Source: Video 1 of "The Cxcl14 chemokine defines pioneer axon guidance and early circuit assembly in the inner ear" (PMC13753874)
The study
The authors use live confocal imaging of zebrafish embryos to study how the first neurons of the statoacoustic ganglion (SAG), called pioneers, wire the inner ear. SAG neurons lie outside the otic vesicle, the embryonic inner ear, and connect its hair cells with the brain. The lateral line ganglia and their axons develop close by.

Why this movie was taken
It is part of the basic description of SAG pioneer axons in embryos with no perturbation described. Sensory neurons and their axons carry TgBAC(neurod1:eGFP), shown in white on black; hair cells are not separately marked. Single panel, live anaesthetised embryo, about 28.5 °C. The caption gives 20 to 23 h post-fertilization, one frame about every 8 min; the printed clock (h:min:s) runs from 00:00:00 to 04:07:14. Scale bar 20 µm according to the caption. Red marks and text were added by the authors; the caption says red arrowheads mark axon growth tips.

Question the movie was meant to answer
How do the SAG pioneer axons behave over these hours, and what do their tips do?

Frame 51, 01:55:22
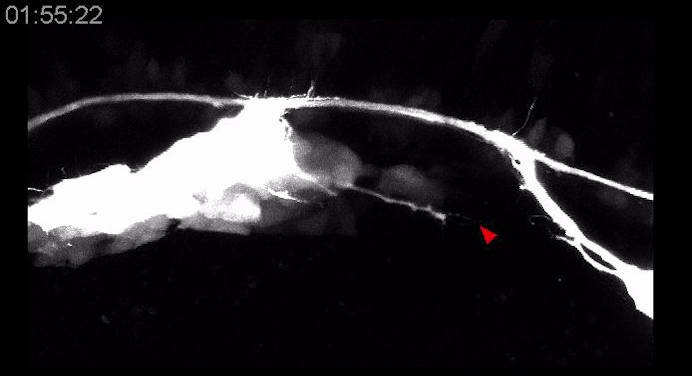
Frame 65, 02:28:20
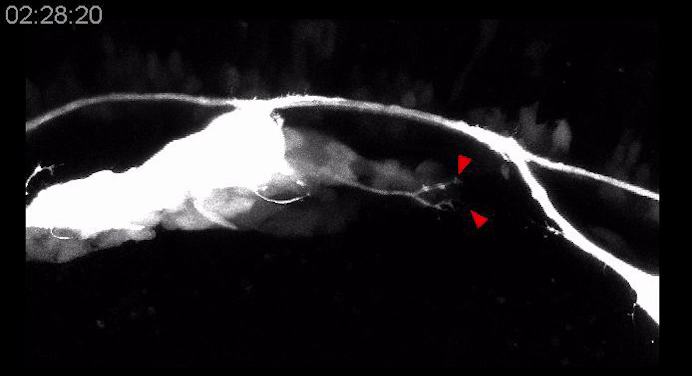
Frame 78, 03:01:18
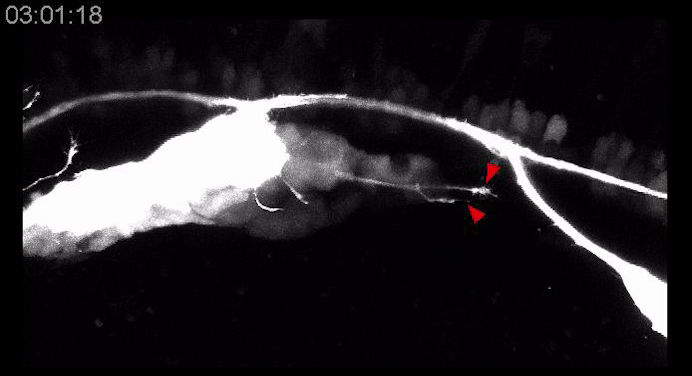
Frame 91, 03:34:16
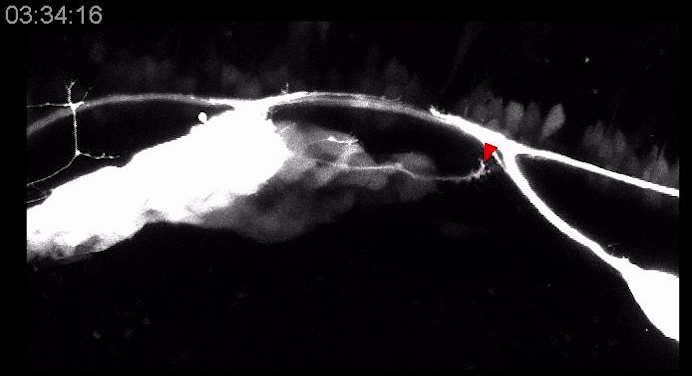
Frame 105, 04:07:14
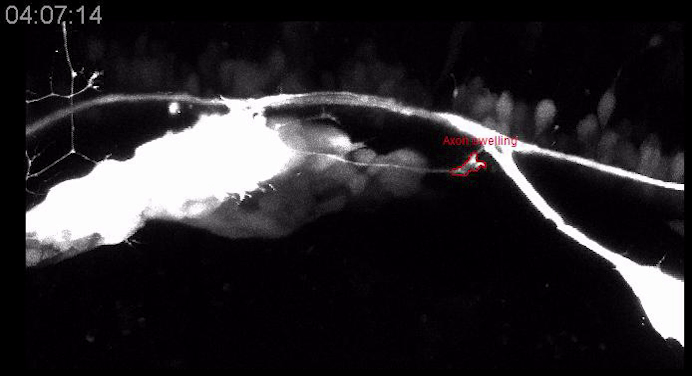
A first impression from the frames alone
The pioneer growth cone meets lateral line axons, stops and becomes an irregular swelling instead of joining the tract. Seen: the surviving tip turns toward the junction. At 222-231 min it forms hooked or curled shapes with no dark gap to the lateral line strand. By 239 min it draws back slightly, and at 247 min it is the outlined swelling on a straight, thin shaft. It does not visibly run along the bundle. Known: growth cones often fasciculate with axons they meet, or collapse and retract. Inference: a third outcome, stall and enlarge, suggests that other sensory axons act as a stop or checkpoint where material accumulates before branching, a turn toward the ear or detachment.

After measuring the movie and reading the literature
Ear pioneer axon briefly touches a neighbouring nerve
In one fish embryo the tip of the first inner-ear axon was bridged to a neighbouring nerve in two consecutive images, then drew back a process and ended as a somewhat larger, lobed terminal; that the nerve caused this is untested, and the authors link such swellings to the first hair cell.

Two tests the proposal needs could not be run: depth of the touching structures, and removal of the lateral line axons. What follows is one axon in one embryo.

The first inner-ear axons grow backwards past the ear towards the place where lateral line axons join the hindbrain tract. The reader proposed that meeting those axons stops the pioneer and makes its tip swell.

A meeting is seen in projection. The stated window holds six distinct images. In two, at 222 and 231 min, the tip reaches the bundle; at 239 and 247 min it is 8 and 11 px away. The dimmest point of the bridge is 100-104 grey in those two images, 7-42 before and 38-45 after, on a background near zero. So the link weakens rather than vanishes. Arrowheads hide its start, and the brightest part of the cone barely moves.

The tip also enlarges, which goes against my first reading. With the bridge excluded, signal rises from 20-23 thousand before to 33.8 thousand at 239 min, then 26.4 thousand at 247 min. The cone was already expanded and branched before the bridge. This order fits the reader's idea but does not test it.

The other unperturbed growth movie does not repeat the withdrawal. By eye, Video 2 shows a thick terminal with a dark gap to the lateral line strands, and later a link that lasts hours while branches come and go. My automatic measurement there failed. Prompt drawing back is thus 1 of 2. In Video 4, a cxcl14 crispant, a tip dwells at the dim tract for nearly three hours, apart from the bright lateral line axons, and later withdraws. Dwelling without joining may therefore not need lateral line contact, with the caution that this embryo is perturbed.

The paper gives another cause for the swelling: first hair-cell contact, seen with a hair-cell label, after which axons extend thinner contacts to hindbrain and lateral line branches. In atoh1b morphants the swelling is lost and most axons extend posteriorly and overshoot, without a reported lateral line projection phenotype. It also proposes that transient contacts may be inhibitory. Figure images could not be opened. Stalling and retraction after contact between unlike axons is known for retinal axons.

I conclude that a brief touch, a withdrawn process and a modest enlargement are seen. A lateral line stop signal is not shown; a hair-cell-linked terminal is more likely, but inferred for this embryo. Little is left as new.

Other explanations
(1) Lateral line axons act as a stop or checkpoint that makes the tip enlarge: about 10%. For: cone signal rises about 1.5-1.6-fold after the bridge, outside the bridge itself. Against: 1 axon; cone expanded beforehand; long-lived contacts and continued branching in Video 2; loss of swelling in atoh1b morphants with no pLL projection phenotype. The decisive test, lateral line ablation, cannot be run here. (2) General growth-cone pausing at a tract or choice point, not lateral-line specific: about 14%. For: in Video 4 (1 crispant embryo) the tip lies at the dim tract, apart from the bright lateral line axons, from about 04:40 to 07:25 without running along it, and is away from it by 09:04. Against: cxcl14 is disrupted there, and arrowheads hide the contact point. (3) Overlap in projection at different depths: about 5%; geometry and reported contacts argue against, but there are no z data. (4) Collapse or light damage: about 1%; the shaft stays continuous and the terminal lobed.

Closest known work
Nearest: PMC13753874 (source, opened). Same axons, swelling and pLL contacts, hair-cell explanation, proposed inhibitory contacts; it describes contacts as maintained for longer. Left as new: a minutes-scale bridge and withdrawal in one axon, with a modest enlargement. PMC5855093 (opened, passages): in culture, contacts between unlike retinal axons mainly stall growth, then tracking or retraction; same kind of response, different axons, no swelling claim in the passages read. PMC10651105 (opened, passages): pioneer SAG neurons guide neuroblasts; no such event in the passages returned. PMC6718271 and PMC2278142 (abstracts only): growth cone morphology and axon-axon interactions in zebrafish. PMC13228537 (preprint): not available.

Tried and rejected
My first reading that the cone did not grow beyond arrowhead and bridge bias was corrected by a check. The author-outline area (255 px with its line, 100 px inside) uses a different boundary from the threshold areas and is not compared with them. First segmentation missed the tip from frame 88 on. In a check the mask caught a lateral line process at frame 71 and at some thresholds of frame 75; unused. Video 2 gap measurement failed: the automatic peak jumped between lateral line strands and the pioneer, and no bundle was found at frame 5; no number from it is used. Micrometres not given because no scale bar was measured in Video 1.

